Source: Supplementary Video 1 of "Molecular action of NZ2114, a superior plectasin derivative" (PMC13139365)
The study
The authors compare the peptide antibiotic plectasin with its triple mutant NZ2114 (D9N, M13L, Q14R). Both target the bacterial cell wall precursor Lipid II. They use NMR, binding assays and high-speed atomic force microscopy (HS-AFM) to test how calcium affects their action on membranes.

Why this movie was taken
It is the HS-AFM recording of NZ2114 without added calcium; a companion movie has 1 mM CaCl2. There are no cells and no fluorescence: the sample is a supported lipid bilayer patch (DOPC/DOPG at equal molarity, 1% Lipid II) on mica in PBS. After a patch was located, NZ2114 was added to 1 µM; the frame of addition is not stated. Single panel; the false colour is AFM signal, presumably height (brighter = higher). The printed clock runs 0 to 800 s over 401 frames, about 2 s per frame. The legend instead gives 1 frame per second for this movie and 0.5 for the calcium one, so the calcium condition rests on file order and caption and is not fully certain. Scale bar 200 nm.

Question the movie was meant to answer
How does the surface of a Lipid II-containing membrane look over time when exposed to NZ2114 without added calcium?

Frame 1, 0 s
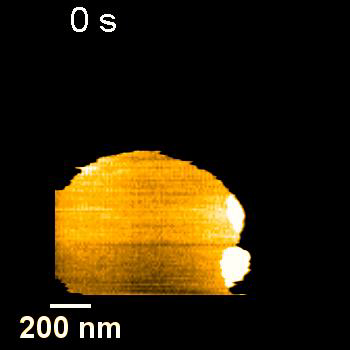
The system is a minimal model of a bacterial membrane: a fluid bilayer of zwitterionic DOPC and anionic DOPG resting on mica, with 1% Lipid II as the drug's target. In living bacteria, Lipid II carries each cell wall building block across the membrane on a lipid tail, with a pyrophosphate linking that tail to the sugar-peptide headgroup. Earlier work on plectasin shows that it grips the pyrophosphate, the first sugar and the pentapeptide, that it assembles with Lipid II into supramolecular structures on the membrane, and that calcium bound to its anionic patch enhances its action (PMC11222147). NZ2114 loses one acidic residue of that patch (D9N) and gains a basic one (Q14R), so it should be drawn more strongly to an anionic surface. The experiment asks whether it reshapes the membrane surface without added calcium.

For now the patch, roughly 900 nm across and cut off by the scan area, is continuous, with a rounded free edge against bare mica. Its surface shows no distinct clusters, domains or holes; the streaks and shaded band follow the scan lines, so they are not membrane structure. Two raised bodies at the rim are probably unfused vesicles, spread lipid or aggregates. Both exceed the display range here, so their heights cannot be compared. Single Lipid II molecules are not resolved, and whether peptide is already present is unknown, so this is a starting state rather than a confirmed peptide-free control.

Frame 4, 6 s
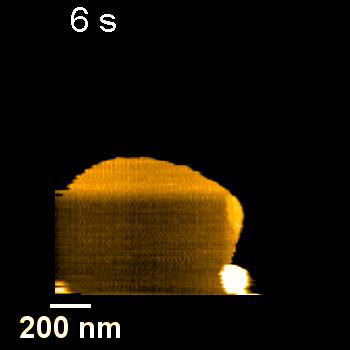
The bilayer stays continuous over these 6 s, with no clusters, pits or domains that would suggest NZ2114–Lipid II assemblies. The large low-looking zone is probably not thinning membrane: its upper boundary runs straight along the scan lines and appears within one frame, as a line-levelling offset would, whereas lipid loss or peptide insertion should follow the patch's own shape. The top edge and the tall lower body also shift the same way, so drift could account for the outline change.

The upper rim body stands only modestly above the bilayer from 2 s onward, so it is probably a flat lens of lipid lying on or against the patch. It need not have collapsed: at 0 s the whole surface read higher and this body exceeded the display range, so its earlier height is unknown. The lower body stays far above the bilayer throughout and is more likely a vesicle or aggregate. Tall material also appears at the lower edge opposite, where mica was bare until 4 s. It may be arriving lipid, but one frame cannot exclude a scan artefact.

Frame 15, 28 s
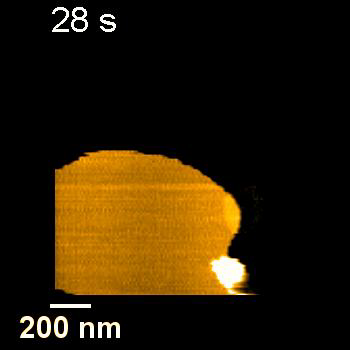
The bilayer shows no sign of reorganisation over these 22 s: it stays continuous, with no clusters, pits or domains, and the low-looking zone of 6 s is back to near-uniform height at 28 s. That zone faded, returned and faded again within seconds along the scan lines, which supports a levelling offset over lipid loss or peptide insertion. The 6 s suggestion of lipid arriving at the lower edge now looks wrong, because that tall signal came and went largely with the same offset and a small notch of bare mica lies there at 28 s.

The upper rim body remains a modest step above the bilayer. Its taller neighbour changes from rounded to angular by 20 s and stays so, probably as a soft vesicle or aggregate deforms or is pushed by the tip. Patch and body move together, fitting drift rather than spreading. NZ2114 could be absent, or bound in complexes too small or mobile to resolve.

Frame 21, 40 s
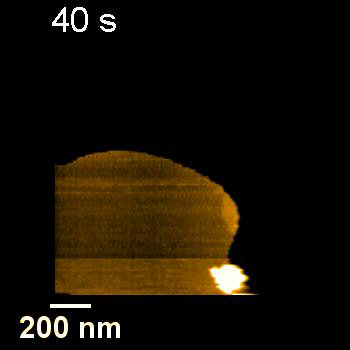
The bilayer is still a continuous, featureless sheet after 12 more seconds, with no clusters, pits or domains to mark NZ2114–Lipid II assembly. It looks much lower at 40 s, but this is again an offset: the low zone ends in a straight scan line across the whole patch, and bands at other positions came and went in the frames before. The top edge recedes until about 34 s and then returns, so the patch shows no net spreading or shrinkage.

The lens-shaped rim region keeps its curved inner border and its small step above the bilayer even as both darken, so this step is real topography rather than an offset. It is probably flattened lipid, though its composition is unknown. The tall neighbour changes outline from frame to frame and no longer moves in step with the patch edge, contrary to the shared motion noted at 28 s. It is probably a soft, loosely held vesicle or aggregate nudged by the tip.

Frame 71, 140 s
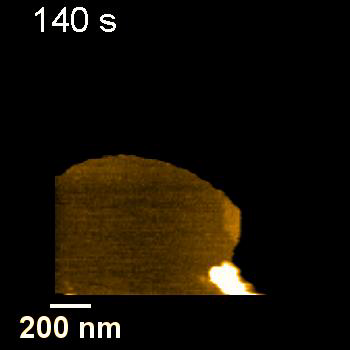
The bilayer remains one continuous sheet over these 100 s, with no lasting clusters, pits or domains, so any NZ2114–Lipid II binding has not yet visibly reorganised the surface. Fine specks and short streaks roughen it at 74 and 124 s, but they do not stay in place and are faint at 140 s. Mobile peptide or small complexes could cause this, though scan noise is as likely. The top edge recedes by 56 s and partly returns by 106 s, which again suggests drift rather than lipid loss.

The lens-shaped rim region keeps its step, so whatever forms it is not spreading evenly into the bilayer. Its tall neighbour goes from rounded to a slanted, elongated form by 90 s and then holds it, probably having settled against the patch edge. A small raised deposit sits beside the lower notch from 56 s onward, so the tall signal there is not solely an offset, as the 28 s note implied. Faint, brief signals on the mica beyond the lens may be loose material or poor tip tracking.

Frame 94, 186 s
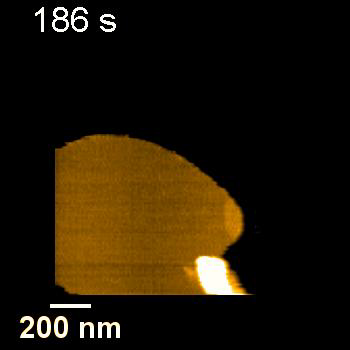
The bilayer remains a continuous sheet with no clusters, pits or domains, but its outline is changing. From about 156 s the top edge advances steadily by roughly 100 nm, while the lens-shaped rim region stays almost in place and the margin between it and the tall body becomes more deeply indented. Rigid drift should carry all of these together, so part of the change is probably a fluid edge rearranging as lipid flows along or spreads over mica; uneven scan distortion could still contribute. Bare mica also widens at the lower corner by 186 s, and the small deposit there is gone, so a net gain of membrane cannot be claimed. Nothing ties this to NZ2114.

The tall neighbour had not settled, as the 140 s note suggested: it shifts inward by about 60 nm, mostly around 164–170 s, which again fits loosely held material. A low raised spur on its bilayer side may be lipid attached to it or a tip-tracking effect. The overall brightening is probably another height offset, not thickening by bound peptide.

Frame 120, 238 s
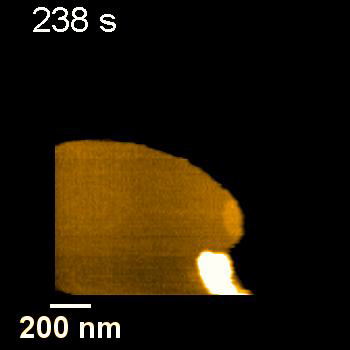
The bilayer keeps its flat, continuous surface over these 52 s, with no lasting clusters, pits or domains, so NZ2114 has still not visibly assembled with Lipid II into anything this scan resolves. The shading changes along scan lines and fits offsets better than thinning.

The free edge is still remodelling. The advance noted at 186 s does not continue: the crest recedes until about 212 s, then partly returns, ending some 30 nm lower. The tall body dips with it at 212 s, so drift explains part of this. By 238 s, however, the crest is flatter while the edge beside the scan border is slightly higher, which rigid drift alone would not produce. Lipid is probably redistributing along a fluid, weakly pinned edge, though scan distortion remains possible.

The lens-shaped region keeps its step and position. The spur beside the tall body shrinks and is gone by 230 s, so it was a transient attachment or tip-tracking effect, not stable membrane structure.

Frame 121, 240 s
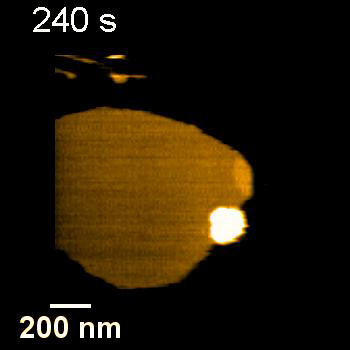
The membrane has probably not moved or grown. Instead the scan area appears to have been repositioned in one step, revealing more of the same patch. The lens region and tall body jump together by about 200 nm with their spacing nearly kept, and the lower margin comes into view, showing a rounded island held by its own edge. The crest moves less, about 160 nm, so displacement rises smoothly across the scan. This fits a scan distortion of roughly 10% and weakens the lipid flow proposed at 186 and 238 s.

The bilayer stays continuous, without clusters, pits or domains. The tall body is now compact, without its elongated tail, so that slanted form was probably partly distortion near the scan border, although a soft vesicle could also have rounded up. Thin strands and blobs on mica beyond the crest may be loose lipid or lines recorded during the jump. The move might coincide with peptide addition, but nothing shows this.

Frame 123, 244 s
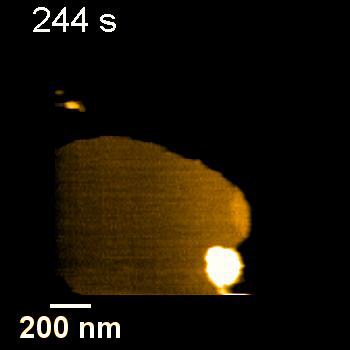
The membrane shows no response here; the scan area has largely moved back, undoing most of the 240 s repositioning. By 242 s the patch is displaced in one step and then nearly still, the tall body by about 200 nm and the crest by about 140 nm. This uneven displacement again fits scan distortion, and the lower margin is cut off rather than lost. The tall body regains a tail, now at the scan border, which supports distortion over a soft vesicle changing shape.

The strands beyond the crest were probably not just lines recorded during the jump, as suggested at 240 s: material persists at a similar distance from the patch but changes form each frame, as loose lipid on mica or tip-dragged aggregate would.

The bilayer remains continuous, without clusters or pits. Its lower signal away from the lens at 244 s is a smooth gradient, more likely tilt or levelling than thinning by NZ2114.

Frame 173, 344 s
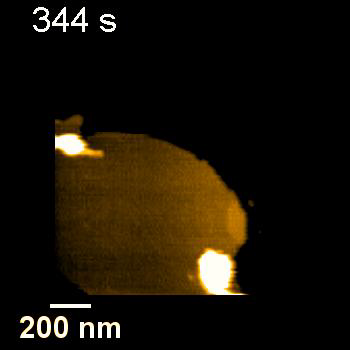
The bilayer stays continuous over these 100 s, with no clusters or pits, so NZ2114–Lipid II assembly remains undetected. The straight-sided low zone at 260 s follows the scan axes and is gone by 278 s, unlike a peptide-rich domain.

What changes is the edge. Loose material beyond the crest fluctuates until 278 s, a small bright signal touches the margin at about 292–294 s, and by 310 s a tall body with a thin tail lies there and stays. Probably a lipid aggregate or vesicle has docked, though continuity with the earlier fragments is unproven. The lobe behind it is about as low as the bilayer, so it may be lipid spread on mica.

The crest recedes about 60–80 nm by 310 s, then recovers by 328 s, while the lens moves little and the new body nearly holds its position. This partly revives the fluid-edge remodelling that the 240 s note weakened, although nonuniform distortion remains possible. A speck beyond the lens, present from 250 s, is probably a mica-bound deposit.

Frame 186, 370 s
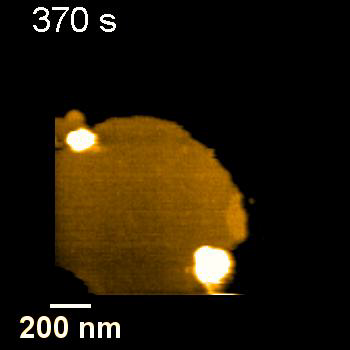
The patch's free edge is remodelling again, and this time distortion explains it less well. The crest advances about 80 nm, with the largest step at 352–356 s, then keeps its new position. The low lobe beside it, crossed by nearly the same scan lines, rises only about 25 nm, while the lens region and the mica-bound speck barely move. Lipid is therefore probably flowing along or spreading from a fluid edge that is pinned near the lens. The lower margin shifts slightly and is cut off, so a net gain in membrane area cannot be claimed.

The newly arrived tall body is not firmly docked, as the 344 s note implied: it slides inward relative to the lobe by 356 s, then largely loses its tail by 362 s, probably a loosely held vesicle or aggregate rounding up. The lobe has nearly bilayer height, fitting spread lipid.

The bilayer interior brightens as an offset would, without lasting clusters or pits, and nothing links the edge changes to NZ2114.

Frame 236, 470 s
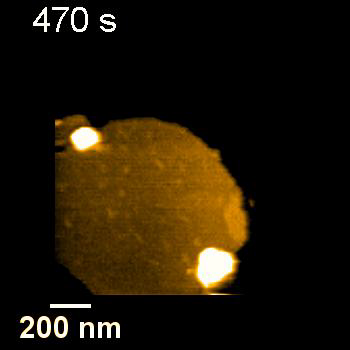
The bilayer is now acquiring small raised clusters, the first change in this movie that looks like NZ2114 assembling with its target. Single faint spots, some drawn out obliquely, appear from about 378–382 s. Several are present by 404–410 s and more by 430–470 s, scattered across the interior rather than confined to the rim. This differs from plectasin on pure DOPC with Lipid II, where assembly starts at the membrane edge and grows inward as a sheet (PMC11222147). Most spots are about 20–40 nm across and stand only slightly above the bilayer. They span several scan lines, unlike line noise, and are too large to be single complexes, so they are probably small NZ2114–Lipid II oligomers. Nonspecific peptide clusters on anionic DOPG, or adsorbed debris, remain possible.

Their positions agree no better than chance even between scans 2 s apart, so they are probably mobile, or form and break up, on that timescale; individual clusters cannot be tracked. The gradual increase suggests nucleation or slow peptide binding, but the unknown addition time prevents calling it a lag.

The bilayer remains unperforated and the crest's earlier advance has essentially stopped, so clustering does not yet visibly disrupt the membrane.

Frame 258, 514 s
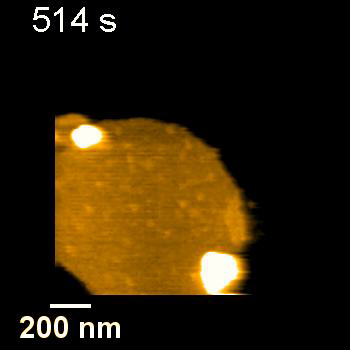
The bilayer keeps its population of small raised clusters, now at least as numerous as at 470 s and present across most of the interior at 514 s. They remain about 20–40 nm across and do not grow into larger domains. Their pattern changes between views only 6–8 s apart while the mica-bound speck stays near the lens, which weakens the idea of fixed debris. They are probably small NZ2114–Lipid II assemblies diffusing in the fluid bilayer, or forming and breaking up, though mobile peptide clusters on DOPG remain possible. If this reading is right, assembly proceeds without added calcium. The overall brightening is more likely an offset than a bound peptide layer.

At the rim, the notch and the bare gap around the newer tall body narrow, mainly by 514 s, so the low lobe is probably merging with the patch, as spread lipid would. The lens looks fainter and its outer margin streaky, probably from poor tip tracking. No pores appear.

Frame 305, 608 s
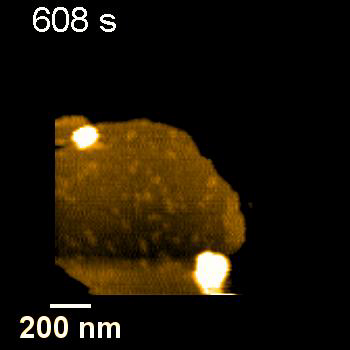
The raised clusters probably continue to assemble in the bilayer, now slightly larger and more distinct. From 546 s many measure about 30–50 nm, and some at 560–592 s look elongated or paired, as if neighbours were touching or moving while scanned. Scan streaks fade over the same period, so some of the gain may be better tip tracking. Their pattern still changes between views about 15 s apart and no large domain forms, which fits mobile, limited-size NZ2114–Lipid II assemblies better than fixed debris. The low band at 608 s follows the scan lines and clusters remain visible within it, so it is an offset, not thinning.

The free edge between crest and lens flattens from about 546–560 s and is slightly concave by 608 s, having retreated roughly 60 nm while the crest, lens and mica-bound speck stay put. Lipid has probably redistributed there, though loss is possible and no link to NZ2114 is shown. A narrow slit still separates the low lobe from the patch, so the merging suggested at 514 s is incomplete. No pores appear.

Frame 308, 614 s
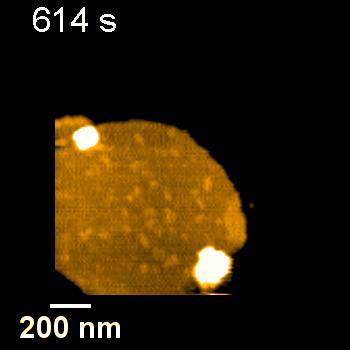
The raised clusters now differ in mobility, which fits NZ2114–Lipid II assemblies of different size or attachment. In the interior somewhat under half reappear within about 25 nm in the next scan, only modestly more than chance, and by 4–6 s the match is no better than chance. Most therefore still move tens of nanometres within seconds, or form and break up. Near the crest, however, one cluster stays within about 15 nm of the same spot in every scan from 608 to 614 s, so at least some assemblies are stable and nearly immobile. Freely diffusing lipids in fluid bilayers typically travel micrometres in this time. Such assemblies are probably large oligomers slowed by their many lipid anchors, by drag from the mica or by pinning to it.

The free edge between crest and lens regains its rounded contour by 610 s, flattens slightly at 612 s and is rounded again at 614 s. The retreat reported at 608 s was therefore reversible, arguing against lasting lipid loss; either the fluid edge fluctuates or the scan is distorted. The low band vanishes within one scan, as an offset would. No pores appear.

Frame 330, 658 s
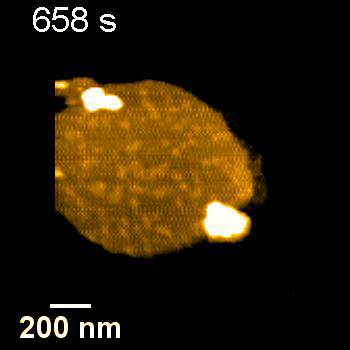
The raised clusters in the bilayer are probably still growing or gathering into groups, and they are slowing. Through 636 s they are mostly compact spots, but by 644–650 s many are elongated, about 50–80 nm long, and a curved group roughly 100 nm across keeps its place near the lower notch. Just over half now reappear within about 25 nm in the next scan, about twice the chance rate, and the cluster near the crest holds its place through 656 s. This is what would be expected if NZ2114–Lipid II oligomers collide and stick, although scan motion can stretch moving clusters and their composition is inferred. It modifies the 514 s view that they do not enlarge, yet none spreads into a continuous domain and no pores appear.

The jump of about 200 nm at 658 s is probably another scan repositioning, which brings the patch's rounded lower margin into view. Clusters are still present but blurred by ripple noise. In this same scan the upper tall body gains a second lobe, the lower one widens, and a low ragged fringe about 60 nm wide appears outside the lens where mica was bare at 656 s. Such simultaneous changes at separate places favour an altered tip that traces some objects twice over sudden events on the membrane, though lipid displaced during the move is possible.

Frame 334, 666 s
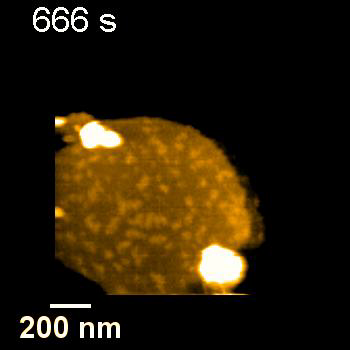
The NZ2114–Lipid II assemblies probably persist as slow-moving oligomers. They look sharper by 664–666 s mainly because the ripple noise fades, so this is not evidence of faster assembly. Some spots in the middle of the patch can tentatively be followed from 662 to 666 s, shifting against each other by tens of nanometres, as separate bodies diffusing in a fluid bilayer would. From 664 s several line up in a row roughly 150–200 nm long. This could be oligomers touching or gathering, but the row follows the scan lines and its regular spacing may be residual vibration. No continuous domain or pore appears.

The patch shifts about 160 nm in one step by 660 s, then creeps further. This mostly reverses the 658 s repositioning, so the lower margin is cut off rather than lost. The ragged fringe keeps its place beside the lens and the upper body keeps its second lobe. Persistence alone does not make the fringe lipid, because an altered tip would repeat the same double trace in every scan; real lipid or peptide–lipid material there remains possible. The lower tall body becomes rounder, either as a soft vesicle relaxing or through scan distortion.

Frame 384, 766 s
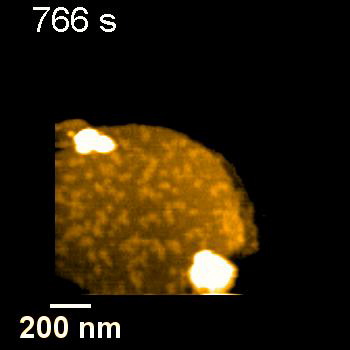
The NZ2114–Lipid II assemblies are probably becoming more numerous and slower while staying discrete. They remain spread across the bilayer, and by 750–766 s more of them appear as irregular, branched or chain-like groups of roughly 50–100 nm, with flat membrane between. About three quarters now reappear within 25 nm after 2 s, against 60% at 664–694 s and a chance rate of about 25%. This fits oligomers touching and sticking without fusing into a continuous layer, since larger or crowded assemblies should diffuse more slowly. Vibration noise around 700–716 s makes any gain in size or coverage less certain. The row seen at 664–666 s does not persist, so it was a passing arrangement or residual vibration.

Most of the pattern still differs between views 16–18 s apart, so the assemblies keep moving. An arc- or ring-like group about 80 nm across recurs beside the lens from 682 s, suggesting slower motion or repeated gathering there. It is not clearly a pore, since its centre stays near bilayer height.

The fringe outside the lens persists, and from about 724 s it widens along the edge toward the crest, from roughly 20 to 50 nm. A growing rim suggests some real lipid or peptide–lipid material on mica, although a tip that keeps changing could also do this. The upper tall body keeps its two lobes. Slow drift of about 40–50 nm explains most of the outline change.

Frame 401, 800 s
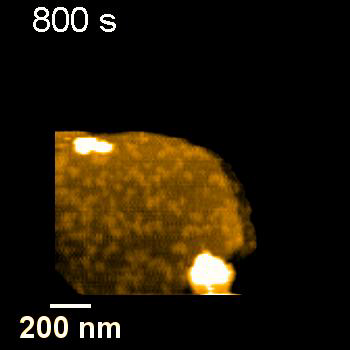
The NZ2114–Lipid II assemblies probably persist to the end as discrete, increasingly immobile oligomers, without fusing into a continuous layer or opening visible pores. Clusters remain across the bilayer at 800 s; ripple noise from 778 s softens them, so fainter outlines do not show disassembly. About four fifths reappear within 25 nm after 2 s and nearly half after 16 s, against a quarter by chance, so many now outlast the 16–18 s turnover stressed at 766 s. Growth, crowding or sticking between neighbours could each slow them. Limited Lipid II (1%) may cap their growth, but this is a guess. If the assignment is right, assembly needs no added calcium; its effect on rate or extent needs the companion movie.

The crest lowers by about 40 nm at 800 s and the upper body looks squashed, yet that body's base stays put and the lower margin barely changes. This is probably scan distortion, so the lobe's apparent merging with the patch is unproven. A small tall spot at the scan border, seen on and off since about 656 s, is probably loose material.

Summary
Lipid II, the membrane-anchored carrier of cell wall units, is the target that NZ2114 must find in a fluid DOPC/DOPG bilayer. Plectasin grips Lipid II's pyrophosphate region and builds larger assemblies (PMC11222147), so binding may appear as raised clusters. From 0 to about 370 s the bilayer stays flat and continuous (0, 186 and 344 s); its broad height changes are mostly scan offsets. Faint raised spots appear from about 378 s and become numerous across the interior, not just at the edge, by 470–514 s. Detected clusters roughly double in density, from about 50 per square micrometre at 400–440 s to about 120 at 750–800 s. Many measure about 30–50 nm by 546–614 s, and from 644 s elongated or branched groups of roughly 50–100 nm appear. They also slow: before about 520 s their positions match no better than chance after 2 s, whereas at 774–800 s about four fifths reappear within 25 nm. These are probably NZ2114–Lipid II oligomers that diffuse, touch and stick. No clear pores form. The free edge also changes shape, partly through lipid rearrangement and partly through scan distortion, while loosely held vesicles or aggregates move along the rim.

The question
The movie answers the question partly. It shows clearly that a flat membrane (0, 186, 344 s) acquires many raised clusters (614, 800 s) that become denser, more grouped and less mobile, without a continuous layer or visible pores. If the file is correctly assigned, this happens without added calcium. The companion file looks different: a continuous raised layer enters from the membrane edge at about 740 s, covers the visible patch by 800 s, and the patch edge then lies further back. This matches earlier plectasin work on the same lipids, which saw a dynamic, heterogeneous structure without calcium and a dense carpet with it (PMC11222147), and so supports the assignment. The two files cannot be compared for rate, because the addition times are unknown and the printed clocks disagree with the legend's frame rates. Height carries no chemical identity, and no membrane lacking Lipid II or peptide is shown here; for plectasin, such controls showed that both are required (PMC11222147). Ripple noise and a probable tip change at 658 s limit late estimates of size and coverage.

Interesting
First, clusters group but do not fuse into a continuous layer, unlike the companion file. Looser packing without calcium, limited Lipid II or repulsion between assemblies could restrain them, or the recording may end too early. Confidence is moderate for the pattern and low for the cause. Adding calcium to an already clustered patch, and varying Lipid II and DOPG, would test this.

Second, the clusters slow down as they accumulate, and mobility varies: one near the crest stays within about 15 nm from 608 to 656 s while most interior ones move on within seconds. Larger size, crowding, sticking or pinning to mica could slow them. Confidence in the slowing is moderate to high, since it appears in both matching and pattern correlation, although clearer late images help. Faster imaging, with labelled Lipid II on cushioned bilayers, would separate these causes.

Third, a ragged low fringe appears on mica outside the lens region in a single scan at 658 s, when the upper tall body also gains a second lobe and the lower one widens. A changed tip tracing objects twice is the simplest cause, but the fringe later widens toward the crest from about 724 s, so some real lipid or peptide–lipid material is possible. Confidence in real material is low. Repeating with a fresh tip, reversing the scan direction and imaging labelled lipid and peptide would test this.

